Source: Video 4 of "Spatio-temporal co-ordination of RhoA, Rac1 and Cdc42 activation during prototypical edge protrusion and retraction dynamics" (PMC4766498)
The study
The authors seed REF52 rat embryonic fibroblasts in fibronectin-coated microfluidic chips, in low-serum medium, and use flow to add and then wash out a growth factor (PDGF) or a drug, while filming the cell edge, the cytoskeleton, adhesions and Rho GTPase biosensors.

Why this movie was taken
It follows actin and adhesions together in one cell given a pulse of Y-27632, a Rho kinase inhibitor that lowers contractility. The protocol is about 30 min before the drug, 30 min with it and 30 min after washout, one image every 2 min. Left: F-actin (Lifeact-mCherry, epifluorescence), inverted contrast, so darker means more signal; the red box marks the region enlarged at right. Right: the adhesion marker VASP-GFP (TIRF, near the glass), coloured by intensity from purple/blue (low) to yellow/red (high). The clock is hours:minutes, 00:00 to 01:28. A red bar beside the "+ Y27632" label at the far right indicates the pulse. Scale bars 10 µm.

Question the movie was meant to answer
Do the cell edge, F-actin and VASP-marked adhesions change when the drug is added and when it is removed, and if so how, when and where?

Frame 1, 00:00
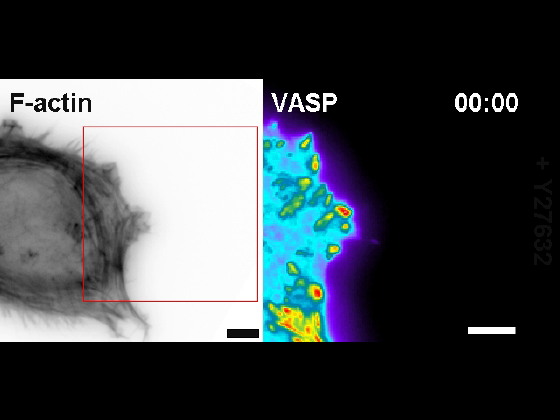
This fibroblast is holding itself under tension before any drug arrives. Its edge is set by a balance: actin polymerisation pushes the membrane outward, while myosin II pulls on actin bundles anchored through integrin adhesions to the fibronectin. Rho kinase (ROCK), downstream of RhoA, sustains that pull by keeping myosin light chain phosphorylated, and through LIM kinase it also protects filaments from cofilin. VASP, an actin-elongation factor, sits in adhesions and at the tips of protrusions, so it marks both anchorage and active growth. Y-27632 will remove ROCK's share of the contractility, and washout will test whether the balance recovers.

At this point Lifeact shows dense actin bundles curving around the cell periphery, with the edge bowed inward between a small ruffled protrusion and a pointed, tail-like corner, as expected where contractile arcs pull between anchor points. VASP is concentrated in discrete, often elongated patches at and just behind the edge, with a large cluster near the tail, consistent with mature adhesions under load. No broad lamellipodium is present; the fine spikes around the margin could be retraction fibres or filopodia, which one frame cannot distinguish. Tension itself is inferred from this architecture, not measured.

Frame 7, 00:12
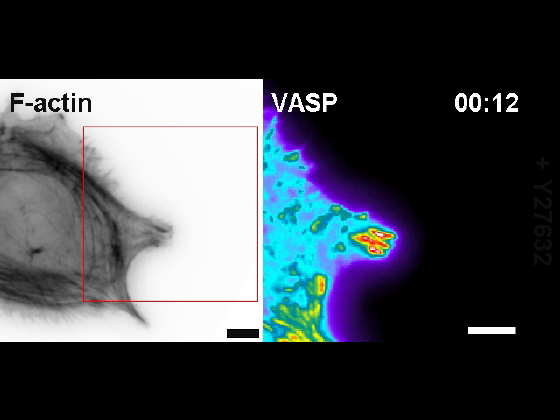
Still without drug, the cell is moving its anchorage outward at one spot while giving it up nearby. VASP-bearing spikes project from the small protrusion by 00:02. Adhesions form along and ahead of them by 00:04, and the protrusion gains roughly 7-8 µm, nearly all by 00:06. The tip then stays put while its fan of adhesions keeps brightening to 00:12 and F-actin condenses there, which fits nascent adhesions maturing once they link to actin and take up load. At least these spikes were therefore protrusive, probably filopodia.

Over the same minutes, the older adhesions behind the tip and along the upper flank fade and shrink, and that flank withdraws to a smooth, taut-looking edge beside a denser peripheral actin bundle. The tail corner narrows to a single point. Myosin pull probably drives the retraction, with adhesion turnover permitting it, though force is not measured. Farther back, at the upper shoulder, a pale F-actin sheet is already pushing out by 00:12. Even under presumably intact ROCK activity, then, protrusion and retraction run side by side, a baseline for judging the drug.

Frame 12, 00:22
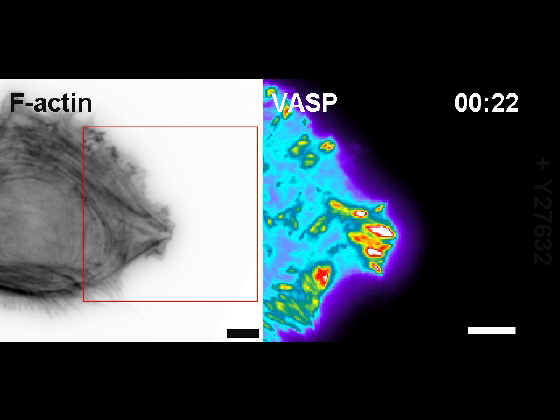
Still before the drug, the cell switches from withdrawing its upper flank to pushing it out, filling the bowed edge beside the anchored tip. Ruffled F-actin spreads from the shoulder along the flank from 00:14, moving the edge some 5-10 µm by 00:22, probably through Rac- and Arp2/3-driven polymerisation. VASP spots appear ahead of the main edge at 00:18 on the flank and 00:20 beside the tip. Each is an adhesion-like patch within 2 min as the edge catches up, so the cell seems to place footholds first and fill in between them.

Below the tip, the edge also fills outward from about 00:18, while the tail thins and is gone by 00:20. The outermost tail adhesions disappear, but those at the tip hold position and brighten. The peripheral actin bundle loosens, perhaps as load is redistributed. Flank advance precedes the final tail release, so that release cannot have triggered it. The visible part of the cell has grown steadily since 00:00, by roughly an eighth, so this cell spreads broadly without ROCK inhibition.

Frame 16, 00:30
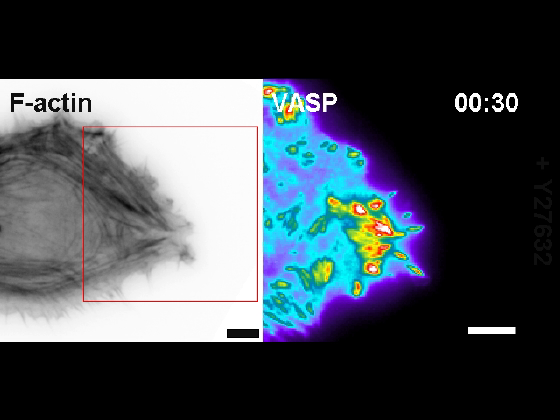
The drug pulse is not yet marked at 00:30, yet the cell launches a second fast protrusion, from the tip that had barely moved since about 00:06. A single faint spike appears at 00:26. By 00:28 a thin, actin-poor sheet with several spikes has advanced 4-5 µm, so that its rim lies roughly 6-7 µm beyond the old anchors, where the dense actin bundles still end. New polymerisation at the front, rather than forward movement of those bundles, is the likely driver. The advance then slows as VASP patches along the spikes brighten and elongate by 00:30, suggesting new adhesions that are starting to engage actin.

On the upper flank, a VASP spot again precedes the filling edge (00:24 to 00:26). At the tip, spikes and sheet come too close together to show that footholds lead.

Some older tip adhesions and the large patch below and behind them start dimming by 00:26, before the surge; the largest tip adhesion weakens only at 00:30. Anchorage is therefore being renewed outward, with ROCK presumably still active.

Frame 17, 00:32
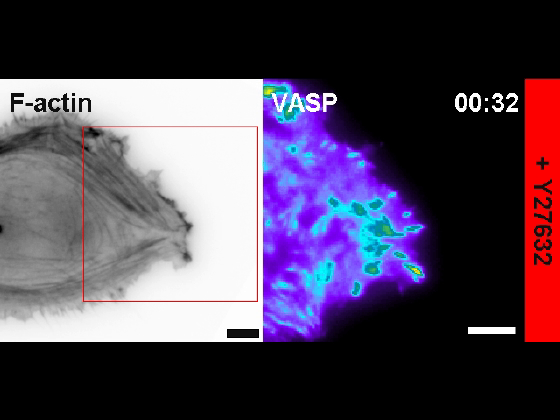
Within the first 2 min of the marked drug pulse, the cell sharply loses VASP from its adhesions without yet moving its anchors. Patches deeper in the cell fall furthest, the large anchors behind the tip fall less, and several of the small adhesions formed at the front since 00:28 fall least; the lowest of these is now the strongest at the tip. This fits ROCK inhibition lowering myosin pull, so that load-dependent adhesions shed VASP first. In HeLa cells under Y-27632, VASP and zyxin leave adhesions before other components, and central adhesions dissolve faster than peripheral ones [PMC3767655], so position as well as youth could explain the difference. Lost VASP therefore need not mean lost anchorage. The diffuse VASP signal also drops by about 40% on the display scale, so a focus or TIRF shift during the flow change may contribute; such a shift alone would not easily spare one group of adhesions.

The edge is already responding: F-actin-rich ruffles sharpen, and the upper flank and lower margin push out, probably by branched polymerisation against reduced tension. The visible cell gains about 140 µm² in 2 min, two to three times its rate just before, although the tip does not advance. The peripheral bundles look slightly paler but remain, so adhesion composition changes before the bundles disassemble.

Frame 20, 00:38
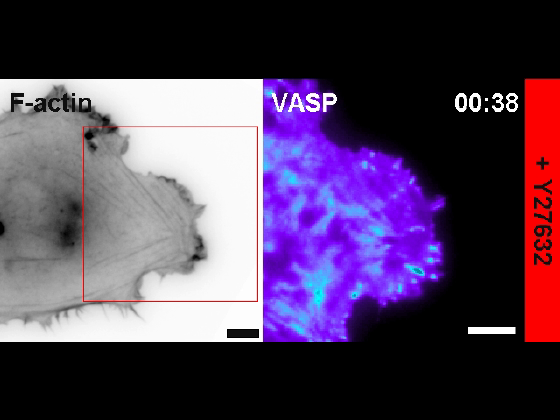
The cell is now giving up its contractile scaffold while its edge spreads. By 00:34 the dense peripheral actin bundles have thinned to finer, sparser fibres, and the large older adhesions have nearly sunk into the diffuse VASP signal; about four-fifths of the patch contrast seen at 00:30 has gone. This is expected when ROCK inhibition lowers myosin light chain phosphorylation and LIM kinase activity, so bundles lose tension and filaments become easier to sever.

The upper flank and tip advance several micrometres by 00:38, rounding the front beneath small F-actin-rich ruffles. In 8 min the visible cell has gained roughly 450-500 µm², about what it gained in the 30 min before the drug. Rac-driven branched polymerisation against weaker pull is probable: Rac is not reported here, but in a companion cell given the same pulse, Rac1 biosensor activity rises near the edge within minutes. New VASP puncta line the rim from 00:34 and multiply by 00:38, staying small, so adhesions evidently still form but may not mature without load, or may hold little VASP. The young adhesion at the lower front persists in place, dimmer, as the edge passes it. Such sharp structures argue against focus as the main cause of the earlier VASP loss.

Spreading is uneven: inward notches separate the advancing lobes. Dense F-actin patches also appear near the cell centre, possibly dorsal ruffles or collapsed bundles.

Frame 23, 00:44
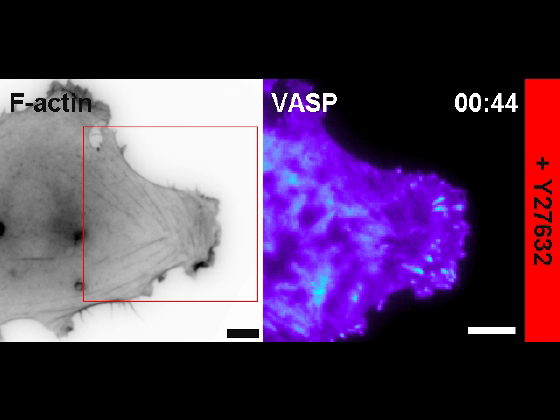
With ROCK still inhibited, the cell now concentrates its spreading at the tip and lower flank and withdraws the upper flank. The front advances about 5 µm by repeatedly projecting and filling in. A spike present at 00:38 is absorbed by 00:40, when two elongated VASP adhesions occupy its base. New projections extend ahead at 00:42, and the sheet between them and the lower corner is filled by 00:44. Behind this front, faint actin bands appear from 00:40 and are clear by 00:44, lying parallel to the edge in newly covered territory, as transverse arcs would.

The new adhesion pair stays fixed but hardly grows, and small adhesions multiply at the lower front while the older one there thins. Some therefore elongate under the drug, perhaps guided by actin fibres and residual myosin activity; in other cells adhesion growth continues until tension falls very low [PMC3726642].

The upper flank loses rim puncta and becomes smoothly concave, so the edge can still retract under the drug, probably through residual or membrane tension where VASP-marked anchorage is sparse. Central F-actin patches shift within minutes and one becomes a ring, favouring dorsal ruffles, possibly macropinocytic, over collapsed bundles. An actin-poor gap opening near the upper shoulder could be a vacuole or a hole.

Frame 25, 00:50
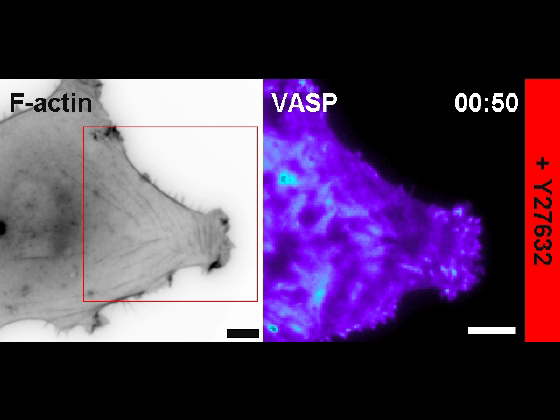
With ROCK still inhibited, the cell keeps remodelling its front: it narrows one side, then pushes forward again. By 00:48 the upper front corner has withdrawn about 5 µm. The elongated adhesion pair there has dimmed sharply, so its elongation did not bring lasting VASP recruitment. A smaller VASP patch nearby stays fixed and now sits at the new corner, probably limiting further withdrawal. Behind the tip, several parallel actin bands now cross the narrowing arm, so the transverse arcs have become denser; finer fibres farther back run lengthwise. Residual myosin pull or membrane tension could be acting in both.

The front gains about 2 µm by 00:48, then 1-2 µm more by 00:50, as dense F-actin ruffles return and small VASP puncta line the rim. The lower flank also fills outward behind new puncta, while older adhesions thin.

The central F-actin patches and ring have vanished by 00:48, supporting transient ruffles. The shoulder gap largely closes amid dense F-actin clumps. Compact VASP spots, with faint F-actin near one, appear in the cell body well behind the front; podosome-like structures or actin-coated vesicles are both possible.

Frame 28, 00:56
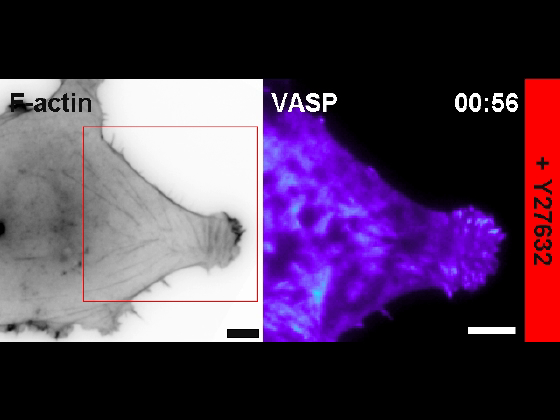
With ROCK still inhibited, the cell extends its tip while both adjoining flanks pull in. The front gains about 4 µm, mostly at its upper corner between 00:50 and 00:54, and F-actin-rich ruffles gather there by 00:56. A fixed VASP patch elongates toward this advance, and another appears ahead at 00:54 and brightens. Growth along actin with residual pull could explain both.

VASP recruitment remains selective: a VASP-rich spike extends below the tip by 00:52, then dims and shortens by 00:56. The lower flank loses its rim puncta and withdraws, leaving thin, probable retraction fibres; the upper shoulder loses its ruffles, smooths and draws in by several micrometres. New ruffles elsewhere around the cell body suggest protrusion is being redistributed rather than stopped.

The transverse bands behind the tip stay distinct as the front moves on, so this arc array is being maintained, and probably renewed, without ROCK's share of contractility. The brightest compact VASP spot disappears by 00:52, arguing against a long-lived podosome.

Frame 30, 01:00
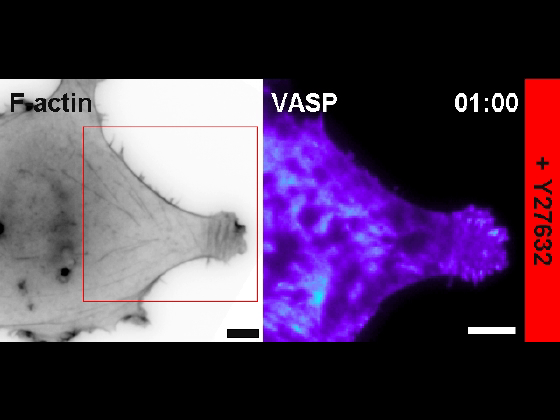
With ROCK still inhibited up to 01:00, the cell is turning its spread arm into a thin neck with a small protrusive head. The lower flank withdraws about 2-3 µm into a smooth concave arc, losing its short fibres. The upper flank also bows inward nearer the body, where it leaves fine, probable retraction fibres. Residual myosin pull or membrane tension on sparsely anchored edge could drive both.

The head gains only about 1 µm, mainly at its lower front. Its F-actin ruffle contracts to a dense knot at the upper front corner, beside the brightest VASP adhesion, which stays fixed. Neighbouring adhesions and the patch at the neck dim, so VASP recruitment is narrowing to the front. Anchorage may not narrow equally: in HeLa cells, peripheral adhesions formed under Y-27632 keep many components while largely lacking VASP and zyxin [PMC3767655]. The transverse actin bands persist in territory the cell gained during the pulse, so ordered actin can be assembled, not merely survive, under the drug.

Ruffling continues at the lower body margin. A dense F-actin spot appears near the cell centre by 00:58 and adjoins a ring by 01:00, consistent with dorsal ruffle closure or macropinocytosis, though uptake is not shown.

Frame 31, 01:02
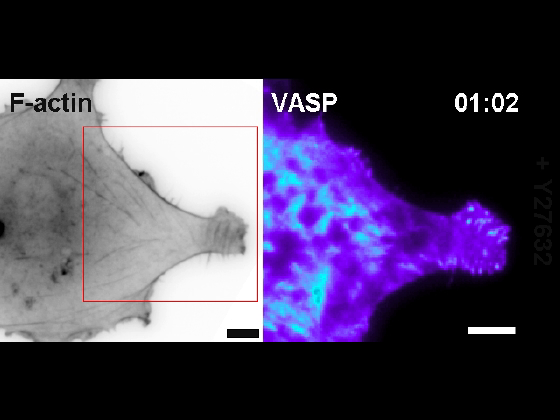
At the first image after the drug marker goes off, the cell is still redistributing protrusion rather than contracting. ROCK activity may be starting to return, but the thin neck and transverse actin bands remain, and no thick peripheral bundle has reformed.

In the head, the upper rear corner pushes out 1-2 µm, with a bright VASP spot just inside the new lobe and another brightening behind it. The strongest front adhesion stays fixed while the dense F-actin knot beside it largely disperses, so that knot was a transient ruffle. The lower head edge withdraws 1-2 µm. A small F-actin-rich ruffle also erupts on the upper flank.

VASP signal rises across the body, reversing the drop at drug onset. Its mottled, mostly diffuse pattern does not establish adhesion recovery; closer membrane contact or a flow-linked focus shift could contribute. The central spot and ring break into smaller F-actin spots, again favouring transient dorsal structures.

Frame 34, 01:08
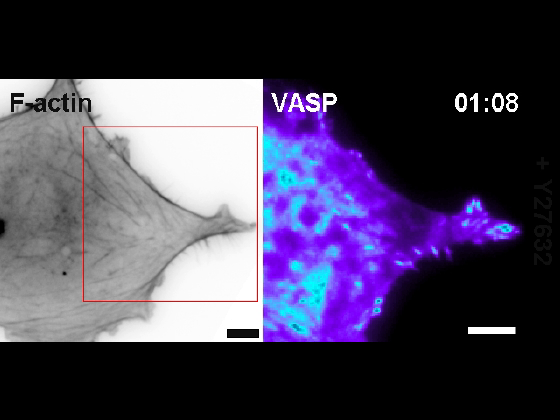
With the drug washed out, the cell rebuilds VASP-rich adhesions and pulls its edge in over the same minutes, as expected if returning ROCK activity restores myosin II contractility. By 01:04, VASP has brightened in discrete patches across the head. The sharp patches now support recovery of VASP in adhesions, which the diffuse rise at 01:02 could not.

Retraction is already under way: beside the neck, the lower edge draws in about 2 µm by 01:04, while the front of the head barely moves. The withdrawal then spreads forward, reaching the front by 01:06 and totalling about 6 µm by 01:08, and it leaves probable retraction fibres. The bright lower front adhesion, present at 01:04, is lost, so VASP recruitment does not guarantee lasting anchorage. The upper and front clusters persist, and the head narrows to a point that gains 1-2 µm. Along the neck, a row of adhesions becomes elongated and bright, consistent with renewed load.

F-actin thickens along both concave margins. The head's transverse bands tilt by 01:04, lose order by 01:06 and give way to lengthwise fibres by 01:08, probably through bundle realignment and assembly under renewed pull. Ruffling continues on the upper flank, so protrusion has not stopped.

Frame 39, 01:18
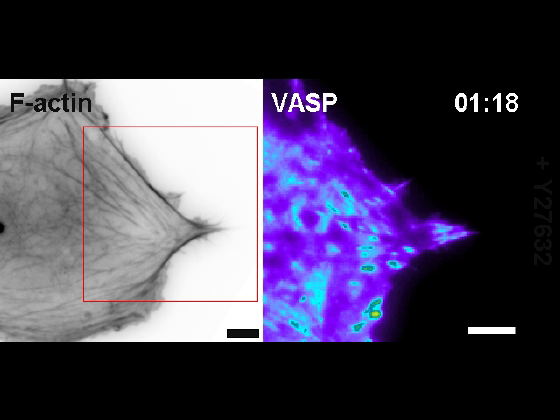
Contractility now appears to overcome the cell's forward anchorage, so the cell retracts its tip onto adhesions farther back, as expected if ROCK-driven myosin II pull has returned. The upper head corner collapses by 01:12, losing its VASP cluster, while the tip holds and its front adhesion brightens to a peak. At 01:14 that adhesion stretches lengthwise, dims and shifts rearward, suggesting sliding under load. The tip then withdraws about 8 µm by 01:18, leaving a tapered point with thin VASP streaks. Strong VASP recruitment thus preceded release, probably reflecting rising load rather than secure attachment.

Behind it, the inner neck adhesions stay in place and brighten while the outermost neck patches disappear. New patches strengthen across the adjoining cell body, and the lower-flank pair becomes the brightest. Long F-actin bundles thicken and converge on the tip, so the contractile scaffold is being rebuilt, though not in its pre-drug arrangement.

Protrusion continues: the upper flank ruffles, fills outward and by 01:18 extends a VASP-bearing spike.

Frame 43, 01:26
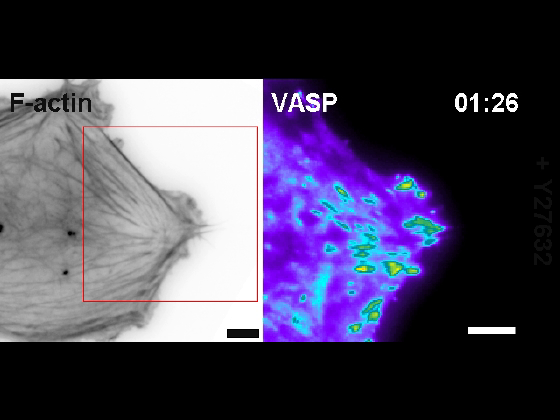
After washout the cell stops retracting and settles on a reinforced front, probably because restored myosin II pull is now balanced by stronger anchorage. The tip slides back another 5 µm or so by 01:22, its VASP streaks moving with it and condensing into an arc-shaped cluster. That cluster then holds position and brightens to 01:26. Thin F-actin fibres left ahead are probably retraction fibres.

Protrusion supplies new anchorage beside it. The upper-flank spike becomes an elongated adhesion by 01:20, and a second VASP patch, faint at 01:22, is bright by 01:24. F-actin ruffles fill the edge between this foothold and the tip, while the straight actin bundle remains behind the new lobe. Spreading and contraction therefore coexist.

Neck adhesions stay fixed and enlarge, with another patch forming just outside them; a lower-margin patch peaks early, then fades. Bundles radiate toward these anchors, consistent with shared load. Compact F-actin spots appearing near the cell centre could be actin-coated vesicles or Lifeact-rich aggregates.

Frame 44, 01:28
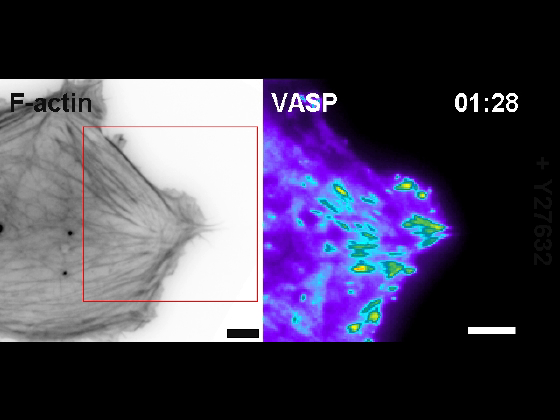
The cell ends the washout period holding its tip in place and filling the edge beside it, so restored pull and protrusion appear near balance. The arc-shaped VASP cluster stays fixed while its front brightens, and its lower part lengthens into a streak pointing toward the tip, consistent with growth along loaded actin. The sheet between tip and upper-flank foothold advances about 1-2 µm as its F-actin ruffles smooth out. Both foothold adhesions hold, and a faint VASP spot remains at the rim between foothold and tip.

Load may still be shifting: the two outer lower-neck adhesions dim while the inner one stays bright and the upper inner patch brightens slightly.

Across the movie, ROCK inhibition reduced adhesion VASP and peripheral bundles within minutes, and spreading became faster but uneven, drawing out a long arm. Washout brought VASP-rich adhesions, F-actin bundles and retraction back over the same minutes, in a new arrangement. The tip ends about 4 µm beyond its 00:30 position, and no adhesion regains the saturated VASP signal seen before the drug. Since this one cell also protruded before the drug, attributing individual edge movements to ROCK remains uncertain.

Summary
This fibroblast's edge reflects actin polymerisation pushing outward and myosin II pulling on actin bundles through integrin adhesions; ROCK supports that pull. Before the drug (00:00–00:30), dense peripheral bundles and VASP-rich adhesions coexist with protrusion, local retraction and tail loss by 00:20, and the visible cell already grows by nearly a fifth. Within 2 min of the marked pulse (00:32), adhesions lose VASP and the flanks spread two to three times faster than just before, though the tip waits until 00:34. Peripheral bundles thin by 00:34, and the front spreads beneath F-actin ruffles lined with small VASP puncta. Spreading is uneven: flanks become concave, transverse actin bands form behind the front, and by 01:00 a protrusive head, some 16 µm ahead of the 00:30 tip, sits on a narrow neck. After washout, discrete VASP patches brighten by 01:04 while the neck's lower edge is already withdrawing; the lower head follows by 01:08, and long bundles thicken as the tip retracts about 16 µm between 01:08 and 01:22. By 01:28, large adhesions and converging bundles hold a new front beside an advancing lobe. Lost and restored contractility probably explains this sequence, but force was not measured.

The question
The movie answers partly. Adhesions and F-actin change clearly: VASP patches dim throughout the enlarged region at 00:32, have lost about four-fifths of their contrast by 00:34, recover from about 01:04 and regain their total contrast, though not their peak brightness, by 01:28. Peripheral bundles thin by 00:34, remain sparse at 00:50 and thicken steadily from 01:04, differently arranged. VASP is not the whole adhesion: under Y-27632, peripheral adhesions can persist while largely lacking VASP and zyxin [PMC3767655], so VASP loss does not show how much anchorage was lost.

The edge changes too. The visible area grows fastest in the first 8 min of drug, the tip advances until about 00:58, the neck forms by 01:00, and the tip retracts mainly from 01:12 to 01:22, but total visible area falls only a few per cent after washout, and this cell also moved before the drug. Three other cells given the same pulse in companion movies help: their area was nearly flat before it, grew by about 24–34% by 01:00 and fell by about 9–31% by 01:28 (some are cut by the field). Spreading and recovery are therefore reproducible; this cell's long arm may not be. Falling diffuse VASP may include focus shift or bleaching; a companion PDGF pulse also lowers VASP signal within minutes. Without a mock-flow control, the drug and the flow change are not fully separated.

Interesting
First, several adhesions formed at the front since 00:28 kept more VASP at 00:32 than older or more central ones, and two still stood out at 00:34. Retention may depend on age, load or position; in HeLa cells, central adhesions dissolve faster than peripheral ones [PMC3767655]. The ranking is fairly certain, the cause is not, because young and peripheral coincide here; tracking VASP, paxillin and traction by adhesion age and distance from the edge across many pulses would test it.

Second, VASP at the tip peaked shortly before that adhesion stretched and slid at 01:14, and the slid cluster later became stable. Bright VASP may report rising load rather than secure attachment. The sequence is clear, the cause uncertain; traction microscopy with VASP and talin-tension imaging could separate these, as could washout with myosin II still inhibited.

Third, transverse actin bands formed under the drug, from about 00:40, in territory gained during the pulse. They then turned lengthwise between 01:04 and 01:08 as retraction began. Some ordered actin may assemble without ROCK, perhaps through MLCK or formins, and returning pull may realign it. Timing and orientation are fairly certain, mechanism speculative; imaging myosin II and phosphorylated light chain, with MLCK or formin inhibition during the pulse, would test this.

